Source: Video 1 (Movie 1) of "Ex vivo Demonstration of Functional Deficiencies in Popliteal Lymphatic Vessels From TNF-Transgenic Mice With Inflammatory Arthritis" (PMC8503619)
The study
The authors remove popliteal lymphatic vessels from wild-type mice and from TNF-transgenic mice with inflammatory arthritis, mount them on glass micropipettes, and measure their contractile function over a range of pressures, with or without a nitric oxide synthase inhibitor (L-NAME).

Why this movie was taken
It is the wild-type example, for comparison with vessels from TNF-transgenic mice. No genotype is printed; the identification rests on file order and the text. The top panel shows one cannulated, unlabelled vessel segment between its two walls, on an inverted microscope in Krebs buffer at 37°C. The printed clock runs from 61.90 to 63.27 min (0 to 82 s). Below are plots against time of input and output pressure (Pin, Pout; kept equal, about 3 cmH2O) and inner diameter in µm; the whole trace is already drawn in the first frame. There is no scale bar on the image. No inhibitor is mentioned for this movie.

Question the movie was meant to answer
How does the diameter of the vessel behave over time at constant pressure, and are any changes regular in size and timing?

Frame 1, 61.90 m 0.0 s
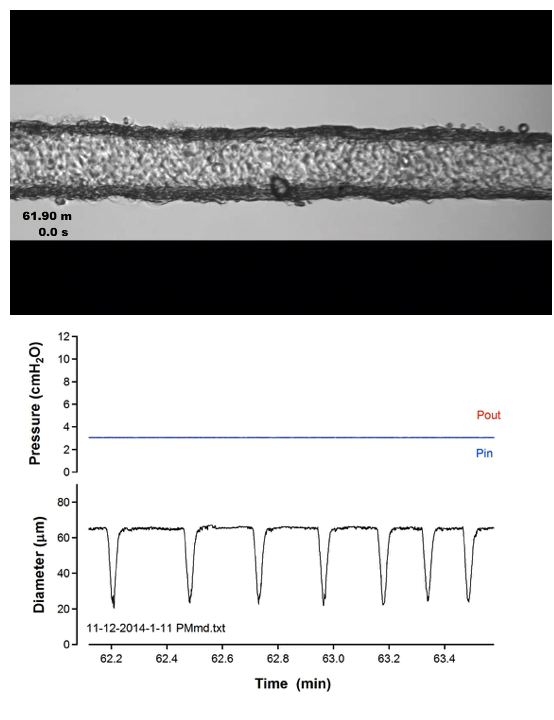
This is a collecting lymphatic vessel, which normally pumps lymph from the lower limb through its own rhythmic contractions. Its wall holds a thin endothelium lining the lumen and a coat of lymphatic muscle, seen edge-on as the two dark bands; the mottled texture between them is probably mostly wall cells seen face-on. In other work on such vessels, muscle cells depolarise spontaneously, calcium enters, and gap junctions spread the action potential so that the segment contracts almost together. Wall stretch raises the pacemaking rate, while endothelial nitric oxide tends to restrain contraction. One-way valves make that squeeze directional, but I see no clear valve here.

With Pin and Pout held equal near 3 cmH2O, no pressure gradient drives flow, and rhythmic narrowing must come from the muscle itself.

The vessel is now in diastole: its muscle is relaxed and the pressure holds the lumen open, with nearly straight, parallel walls. The pre-drawn trace rests near 65 µm and drops to about 20–25 µm seven times. Depth is therefore fairly uniform, emptying roughly 85–90% of the lumen's cross-section if it stays circular, but the intervals shorten from about 16 to 9 s. The trace's time axis starts later than the printed clock, so individual beats need matching cautiously.

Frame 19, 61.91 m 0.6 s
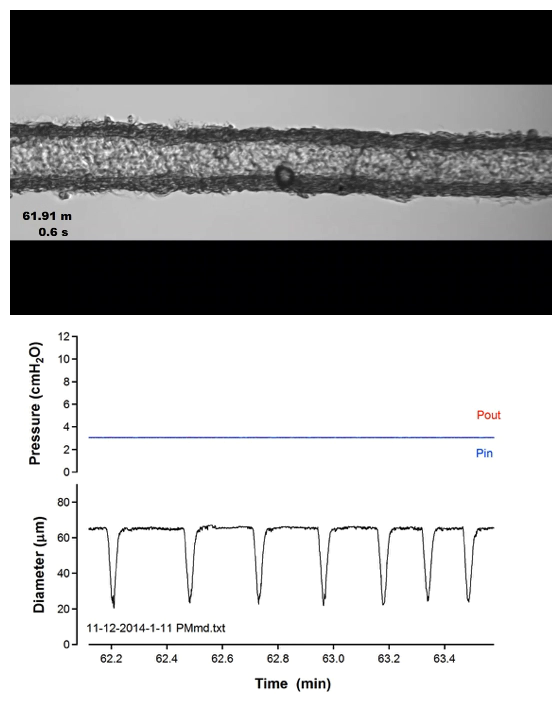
The vessel has left diastole and entered systole: its muscle coat is shortening around the circumference and squeezing the lumen. The inner walls stay nearly straight for the first 0.1 s, then draw together by 0.4 s, and by 0.6 s have taken rather more than a quarter of the lumen's width, still well short of the narrowest point on the trace.

The squeeze is not quite simultaneous. Already at 0.1 s, before any narrowing, the whole wall slips along its axis toward one end (the leading end from here on), most near that end, and at 0.4 s the lumen is down to about 86% there but 93% at the opposite, trailing end. The lag over the visible length is only about 0.1 s. That fits an action potential arriving from beyond the leading end and running through coupled muscle cells, opening L-type calcium channels and driving myosin, though neither voltage nor calcium is measured here. In other work such waves run at about 10 mm/s (PMC12148206).

The wall bands thicken as the lumen closes, and the outer width shrinks less than the inner, because wall tissue barely changes volume and bunches inward. Pressure stays flat, supporting a muscle-driven squeeze. If this is the trace's first dip, its axis runs about 0.3 min ahead of the clock.

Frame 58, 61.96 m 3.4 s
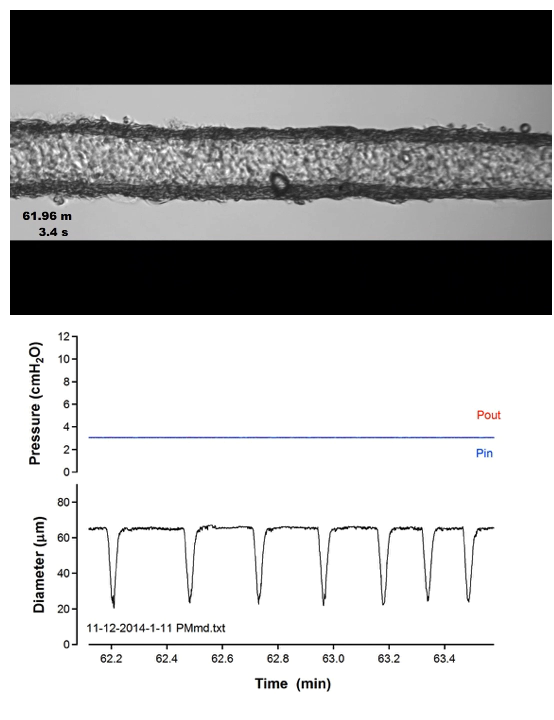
The vessel completes its squeeze and returns almost to diastole, so one whole beat takes about 3 s. Its lumen is narrowest near 1.4 s but stays open, is already widening by 1.9 s, and recovers most of its width by 2.9 s, with only a little more by 3.4 s. Closing takes a little over 1 s and reopening about 2 s, so relaxation is the slower phase.

The muscle has probably repolarised, closing its calcium channels. Pumps then clear calcium and phosphatase switches myosin off, though none of this is measured here. Muscle cannot push the wall outward; the steady 3 cmH2O re-expands it, stretching the thickened wall thin again and presumably drawing fluid back from the pipettes. In the body, this phase refills the segment.

Relaxation is uneven: at 2.2 s the trailing half is still near half its resting width while the leading half has regained about three-quarters. That lag of about half a second is several times longer than the lag in closing, so late arrival of the contraction cannot explain all of it. The beat fits the trace's first dip only if the trace axis runs about 0.3 min ahead.

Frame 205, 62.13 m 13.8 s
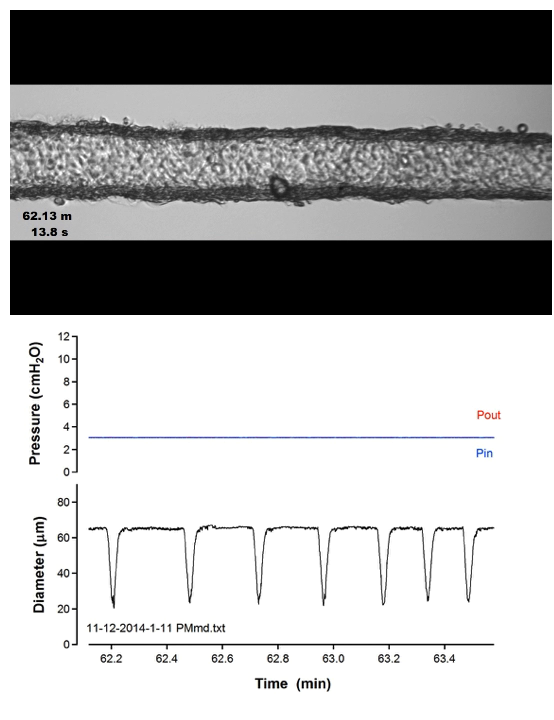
The vessel rests in a long diastole, with its muscle relaxed and the lumen held open by the steady pressure. The lumen is at about 98% of its resting width by 4 to 5 s, then creeps out over the next 5 s by a final 2%, little more than 1 µm, so the tail of relaxation outlasts the beat I described. It then holds its width until 13.8 s, with no partial squeeze or local twitch and no sign that tone is building up again.

The wall is mechanically quiet but probably not electrically silent. In other work on mouse collecting lymphatics, the muscle cells themselves show local calcium releases during diastole and depolarise slowly until they fire, and the slope of that ramp tracks contraction rate (PMC12425481); calcium-activated ANO1 chloride channels contribute. This ramp need not produce visible force. In the body, the pause gives the segment time to fill.

The offset between clock and trace is not yet settled, because the trace predicts the next minimum near 18 s with or without it.

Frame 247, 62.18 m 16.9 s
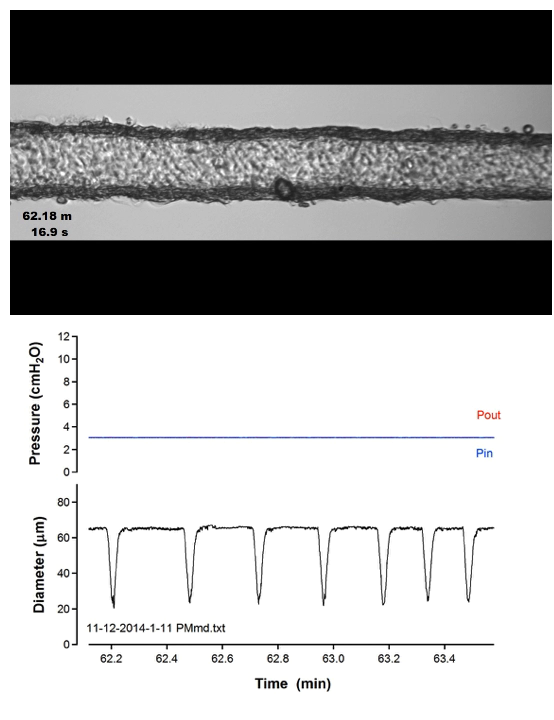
The vessel ends its long diastole and begins its next systole: the lymphatic muscle has just started to build force. The lumen holds its full width until 16.6 s, and by 16.9 s the inner walls have barely begun to draw together. No visible tone builds up beforehand, as expected if the pacemaker depolarisation stays below the threshold for calcium entry and the action potential then recruits the muscle abruptly.

Before much narrowing, the whole visible wall slides along its axis toward the leading end, carrying its attached cells and debris, about twice as far near that end as near the trailing one. The first beat began with the same pull. The segment is held at both ends, so muscle beyond the leading end has probably fired slightly earlier and is tugging on wall that is still relaxed; uneven stiffness could contribute.

Nearly 17 s separates this onset from the last, close to the first interval on the trace. The beat has barely begun, so its depth cannot be judged yet.

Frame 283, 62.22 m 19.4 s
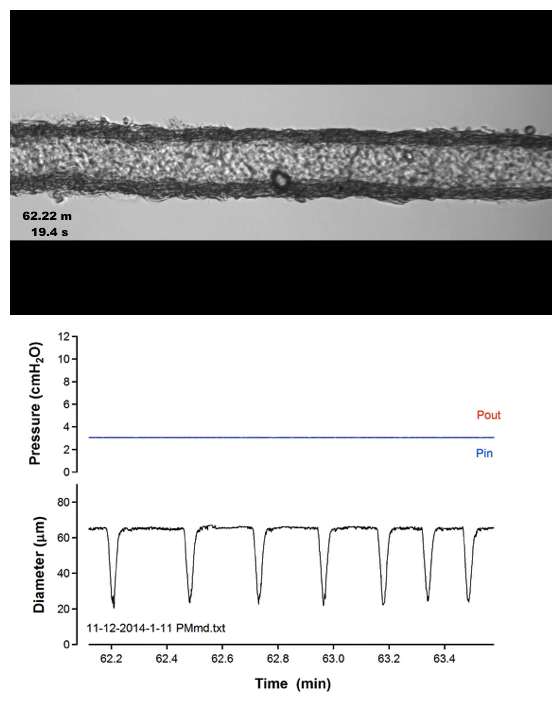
The vessel completes a second full systole, and its muscle is now well into relaxation. The lumen is close to its narrowest at about 18.1 s, still open at roughly 40% of its resting width, and has regained perhaps four-fifths by 19.4 s. The wall thickens and then thins again, as in the first beat. Similar depth after a full rest fits near-complete recruitment of the coupled muscle by each action potential, with comparable calcium entry, though calcium is not measured.

Relaxation is again uneven: between 18.6 and 18.9 s the leading half reopens while the trailing half remains clearly narrower. The trailing half also closed last, but only by about 0.1 s, whereas it reopens nearly 0.4 s late. Later firing therefore accounts for only part of the lag; that muscle probably also clears calcium more slowly, or is thicker or stiffer there.

The minima are about 16.7 s apart, close to the trace's first interval, which modestly favours the 0.3 min offset; the next beat should help to test it.

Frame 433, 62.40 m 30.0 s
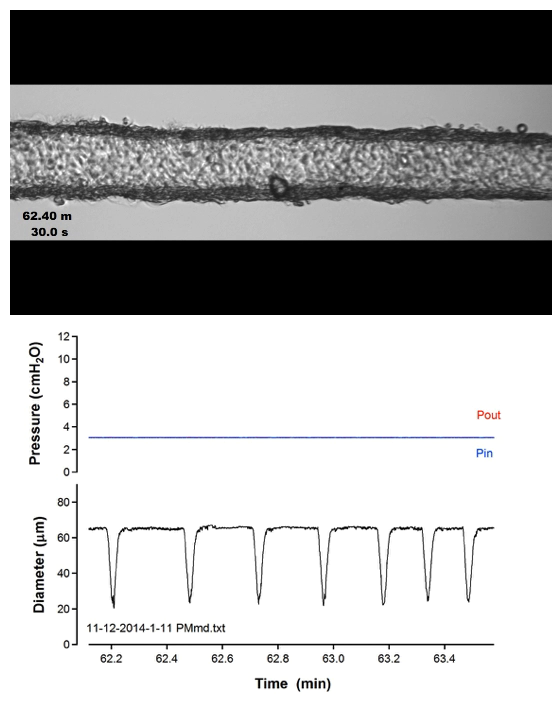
The vessel's general relaxation finishes, but one patch of its wall contracts again on its own. By 20.4 s most of the lumen is near resting width, and the patch, in the trailing half, has only a shallow dent. The dent then deepens to about 12 µm at 21.7–22.2 s, some four seconds after the squeeze peaked, and fades to a trace by 24.5 s, while the facing wall keeps its outline.

This is new shortening rather than slow recovery. As the dent grows, cells on both sides of it are drawn toward it along the wall, and almost the whole segment slides 3–8 µm past its resting position toward it, then drifts back as it flattens. Muscle in one sector of the wall has probably fired or kept releasing calcium without recruiting its neighbours. A passive fold could dent the wall but would not readily drag the segment past its resting place. Neither tension nor calcium is measured.

The contraction does not spread and brings no early beat, so the coupled muscle around it probably stays below threshold or is still refractory. From about 25 to 30.0 s the lumen holds its width with steady tone. Both possible trace alignments predict the next minimum after this point, so the offset remains untested.

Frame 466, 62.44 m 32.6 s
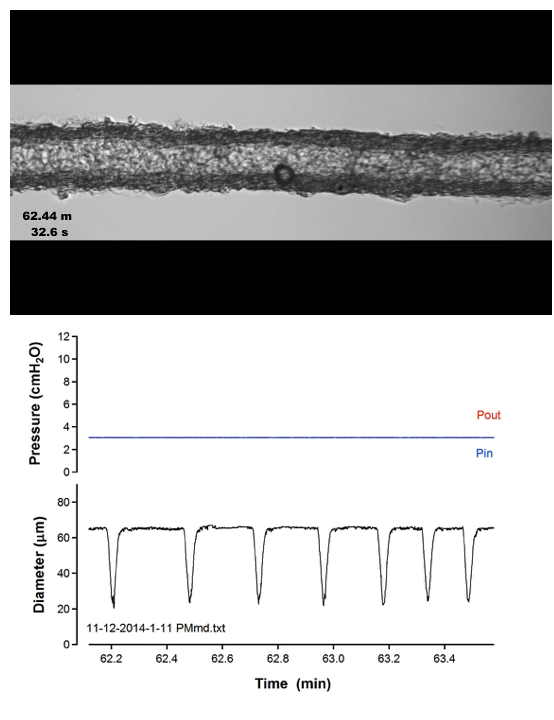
The vessel begins its third systole, again abruptly: its lumen stays at full diastolic width until 31.8 s, narrows slightly by 32.1 s, and is down to roughly 60% by 32.6 s as the wall thickens. The patch that contracted by itself after the last beat now draws in with the rest, so it did not visibly hinder the next contraction.

The wall again slides toward the leading end, about 5 µm by 31.8 s before any narrowing. At 32.1 s cells near that end have moved about 15 µm and those near the trailing end about half as far. The lumen then closes first at the leading end, which is at 76% at 32.3 s against 83% at the trailing end. Pull and squeeze agree on the order, so the action potential probably entered from beyond the leading end and swept the visible length in about 0.1 s.

Onset comes about 15 s after the last, against nearly 17 s before, so the pacemaker has probably reached threshold sooner at unchanged pressure. Without the 0.3 min offset, the trace would predict a minimum near 35 s; with it, near 33 s. This early onset favours the offset, making this the trace's third dip.

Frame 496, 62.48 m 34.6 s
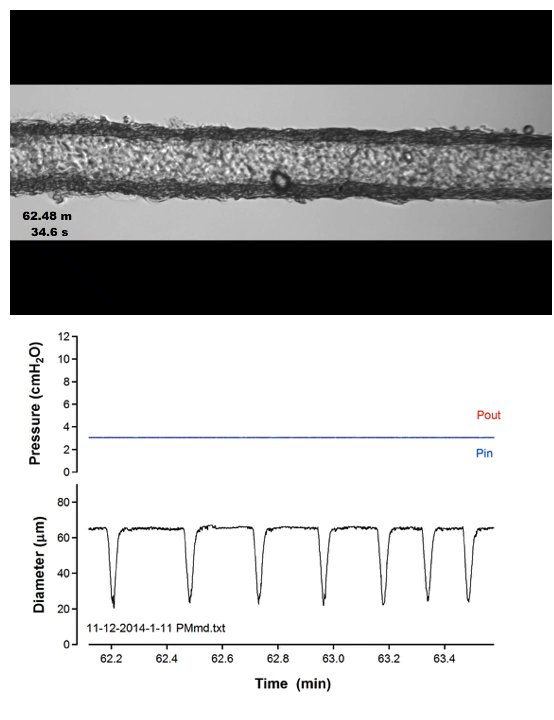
The vessel reaches peak systole and is already relaxing. Its lumen is narrowest near 33.1 s, roughly 40% of resting width or a little less, then reopens to about four-fifths or more by 34.6 s as the wall thins. The muscle therefore has almost no plateau, probably because calcium entry is brief and myosin starts switching off soon after the peak. Near the minimum, streaks crowd the face-on wall, probably the inner surface folding as its circumference shortens.

Relaxation is again uneven: at 34.1 s one half is clearly wider than the other. The wall also slides along its axis, the middle during closure and one end only as reopening begins, so neighbouring stretches release tension at different times; whether calcium or stiffness differs is unknown.

Minima now lie 16.7 and 15.0 s apart, matching the trace's first two intervals. With similar depth each time, this makes the 0.3 min offset fairly secure: rate is creeping up while stroke size barely changes.

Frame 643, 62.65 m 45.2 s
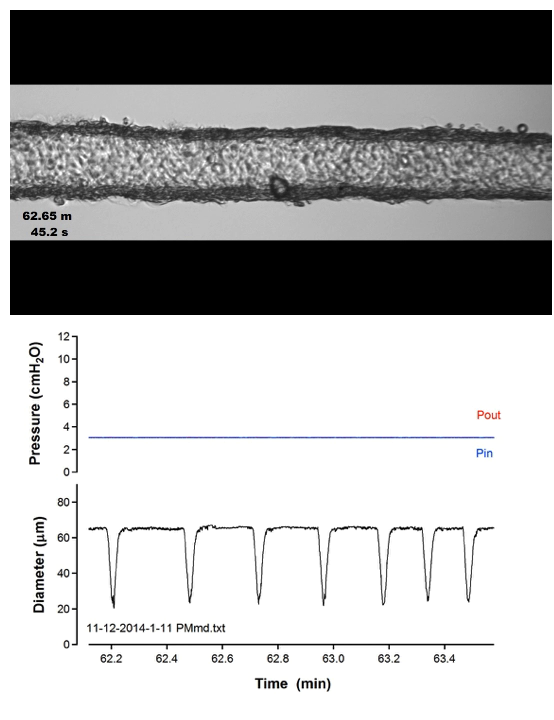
The vessel finishes relaxing and spends almost the whole interval in diastole. Its lumen is within about 2% of resting width by 36.4 s as the wall thins, and cells near the leading end slide back along the axis. The last micrometre or two of width and position settle over the next few seconds, and both then hold to 45.2 s, so the axial pull came and went with the squeeze and resting tone stays steady.

No dent forms this time: the patch that contracted by itself after the second beat simply relaxes with the wall around it. That event was therefore not a fixed stiff spot or a step in every beat, but a brief local contraction that failed to recur. The trace also wobbles slightly after its second dip only, at the time of that contraction if the offset is right.

The muscle's pacemaker is probably depolarising again without producing visible force. With the offset, the trace predicts the next minimum near 47 s, so continued rest at 45.2 s is consistent with it.

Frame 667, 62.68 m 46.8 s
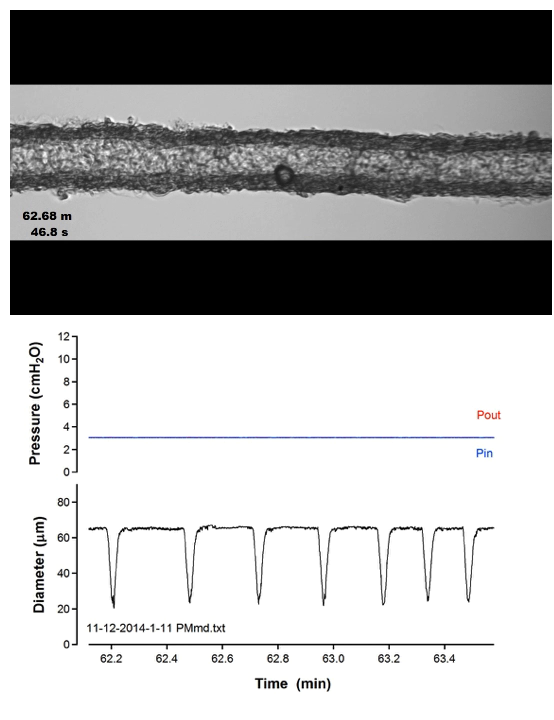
The vessel starts its fourth systole with the same abrupt recruitment of its muscle. The lumen holds full diastolic width until about 46.0 s, narrows only slightly by 46.2 s, then closes to roughly 60% by 46.8 s as the wall thickens along the whole visible length.

Axial pull comes ahead of most of the squeeze. Cells and debris attached to the wall slide toward the leading end by 46.2 s, furthest near that end, then the middle slips back slightly while the lumen keeps closing. The leading end also narrows about 0.1 s ahead of the trailing end, as before. Together these support the idea that muscle beyond the leading end fires first and tugs on still-slack wall, until local contraction balances it. The electrical wave itself is unseen, and uneven stiffness could contribute to the sliding.

Onset follows the last by just over 14 s, after nearly 17 and then 15 s, and agrees with the offset trace. The pacemaker is probably reaching threshold sooner, although pressure is unchanged. Lower nitric oxide or a steeper depolarisation could do this; neither is measured.

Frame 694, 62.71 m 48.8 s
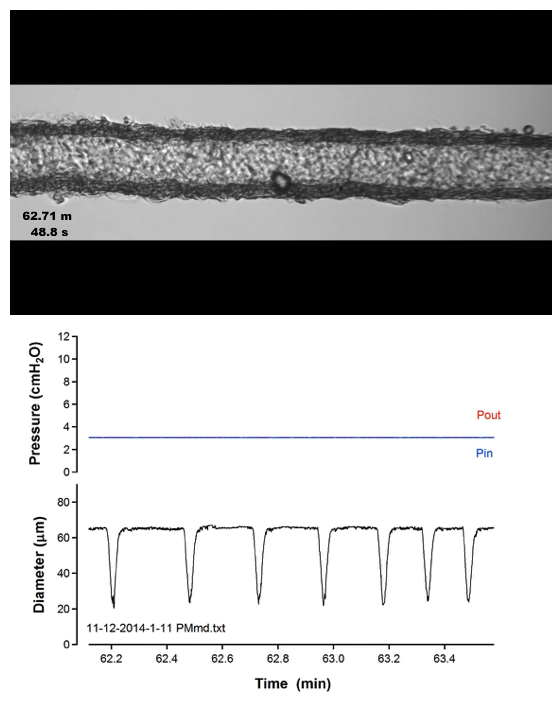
The vessel completes its fourth squeeze and is already well into relaxation. Its lumen is narrowest near 47.5 s, at roughly 40% of resting width, begins reopening by 48.0 s, and is back to about 85% by 48.8 s as the bunched wall thins.

This beat comes after a shorter rest, yet looks as deep as earlier ones. The lumen had refilled completely, so the muscle started at the same stretch, and its calcium channels and stores had probably recovered as well, although neither is measured. Shortening diastole this far therefore costs no stroke; in the body, with lymph to fill it, the vessel could pump more per minute.

Release is again uneven: at 48.3 s the trailing half is at about 60% of resting width while the rest is at 70–80%, and it still trails by about a tenth at 48.8 s. The same half lags each time, so the delay probably belongs to that stretch of wall, but it is a delay of a few tenths of a second rather than a failure to relax.

The minimum follows the last by about 14.4 s, against roughly 14.1 s on the trace, so the offset of nearly 0.3 min now holds for four beats.

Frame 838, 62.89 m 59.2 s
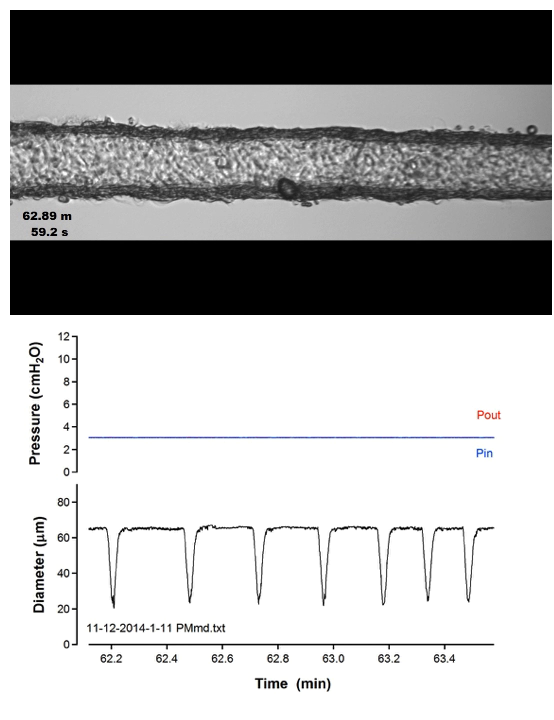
The vessel has finished relaxing, rested, and is just starting its fifth systole. The lumen regains its resting width by 50.5 s, 3 s after the squeeze peaked, with no late dent. Cells attached near one end slide back slightly by then, showing that axial tension has been released too. Width and position then hold through 57.4 s, so resting tone stays steady while the muscle's pacemaker probably recharges.

By 59.2 s the wall has shifted along its axis toward the same end as before, most near that end and least at the other, while the lumen has hardly narrowed. Face-on cells move with the edges, so the whole wall is being pulled. This supports the idea that muscle beyond that end fires first and drags a still-relaxed segment, though neither voltage nor tension is measured.

Onset follows the last by about 13 s, after just over 14 s, so pacing is still quickening at unchanged pressure. The offset trace predicts a minimum near 60.4 s, consistent with this start.

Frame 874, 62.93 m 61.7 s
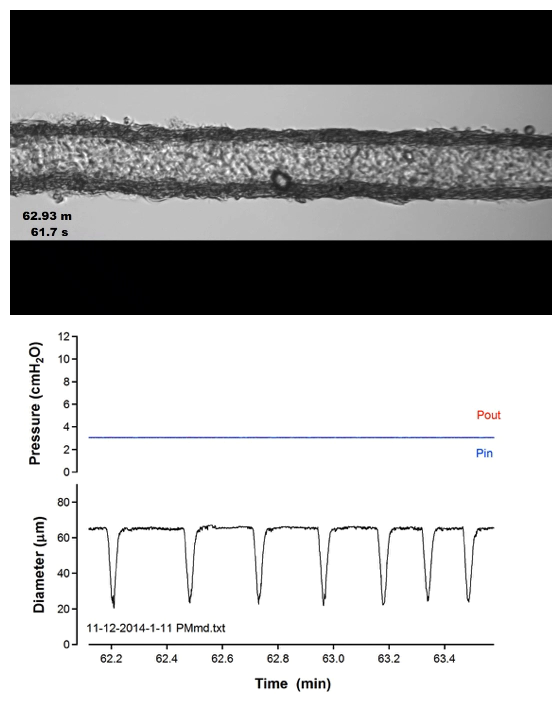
The vessel completes its fifth squeeze and its muscle is well into relaxation. The lumen narrows strongly by 59.9 s, is close to its narrowest at about 60.4 s (roughly 40% of resting width, still open), and has regained about four-fifths by 61.7 s as the bunched wall thins. The depth matches earlier beats although the rest before it was shorter, so the contractile machinery has probably still recovered fully between action potentials.

After the initial axial tug, cells and debris on the middle wall slip slightly back while the lumen closes, as in the fourth beat. Local muscle has probably begun to balance the pull from beyond the leading end. Release is again uneven: at 61.2 s the trailing half is at about half its resting width against three-quarters at the leading end, and at 61.7 s it is still about a tenth behind, with a small inward step where the two meet. The same stretch has now relaxed late in every beat.

The minimum falls about 12.9 s after the last, matching the trace's fourth interval. Pacing therefore keeps quickening at flat pressure while stroke size holds.

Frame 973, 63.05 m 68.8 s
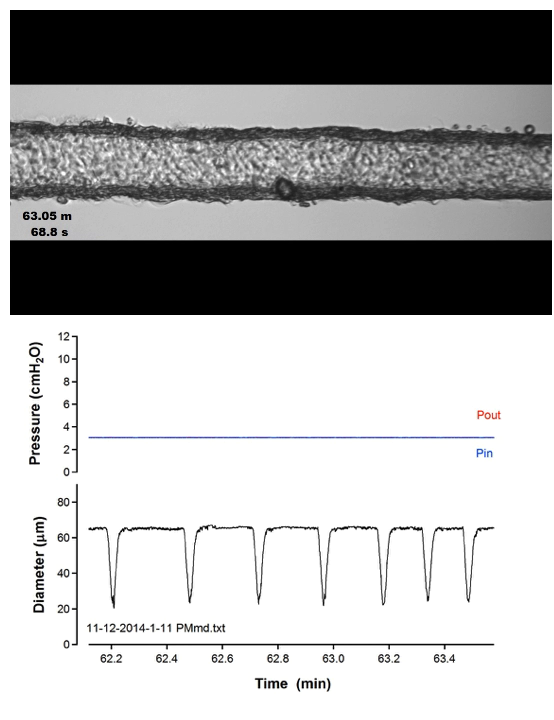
The vessel finishes relaxing, rests only briefly and begins its sixth systole. Its lumen is back at resting width by 63.0 s, with cells near one end slid back along the axis. Both then hold through 67.5 s, so muscle tone does not creep up during this short rest.

By 68.8 s the wall has again moved toward the same end, most near that end and least at the other, while the lumen has barely narrowed. The repeated direction gives no sign that pacing has jumped to the opposite side, though the pacemaker site is unseen.

Onset comes about 9.6 s after the last, a larger step than before, and agrees with the offset trace, which predicts a minimum near 70 s. The lost time comes from diastole; relaxation takes as long as earlier. With pressure and resting width unchanged, extra stretch is an unlikely cause. A steeper pacemaker depolarisation is probable, but what drives it is not measured.

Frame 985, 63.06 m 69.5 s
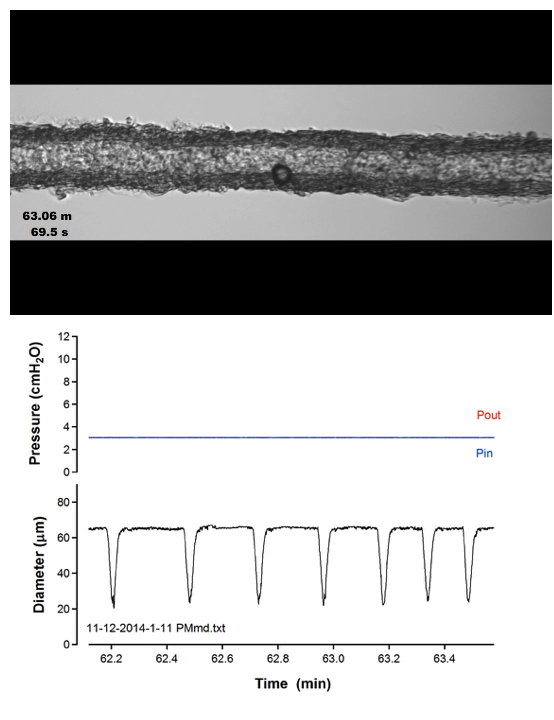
The vessel is in mid-systole of its sixth beat, and its muscle is shortening quickly despite the briefest rest so far. The lumen falls from nearly full diastolic width to about 85% by 69.0 s, 70% by 69.3 s and roughly half by 69.5 s. That is about as fast as earlier closures, so calcium channels, stores and myosin have probably recovered enough to start a vigorous squeeze, although none is measured. The minimum has not yet been reached, so stroke depth remains to be tested.

The inner width again shrinks far more than the outer as the wall bunches inward along the whole segment. Axially, the middle wall creeps a little further toward the pulling end until 69.0 s, then slips back as the lumen closes, while cells near that end keep their displacement. This repeats the fourth and fifth beats and fits local muscle coming to balance an earlier pull from beyond the view; uneven stiffness could still contribute.

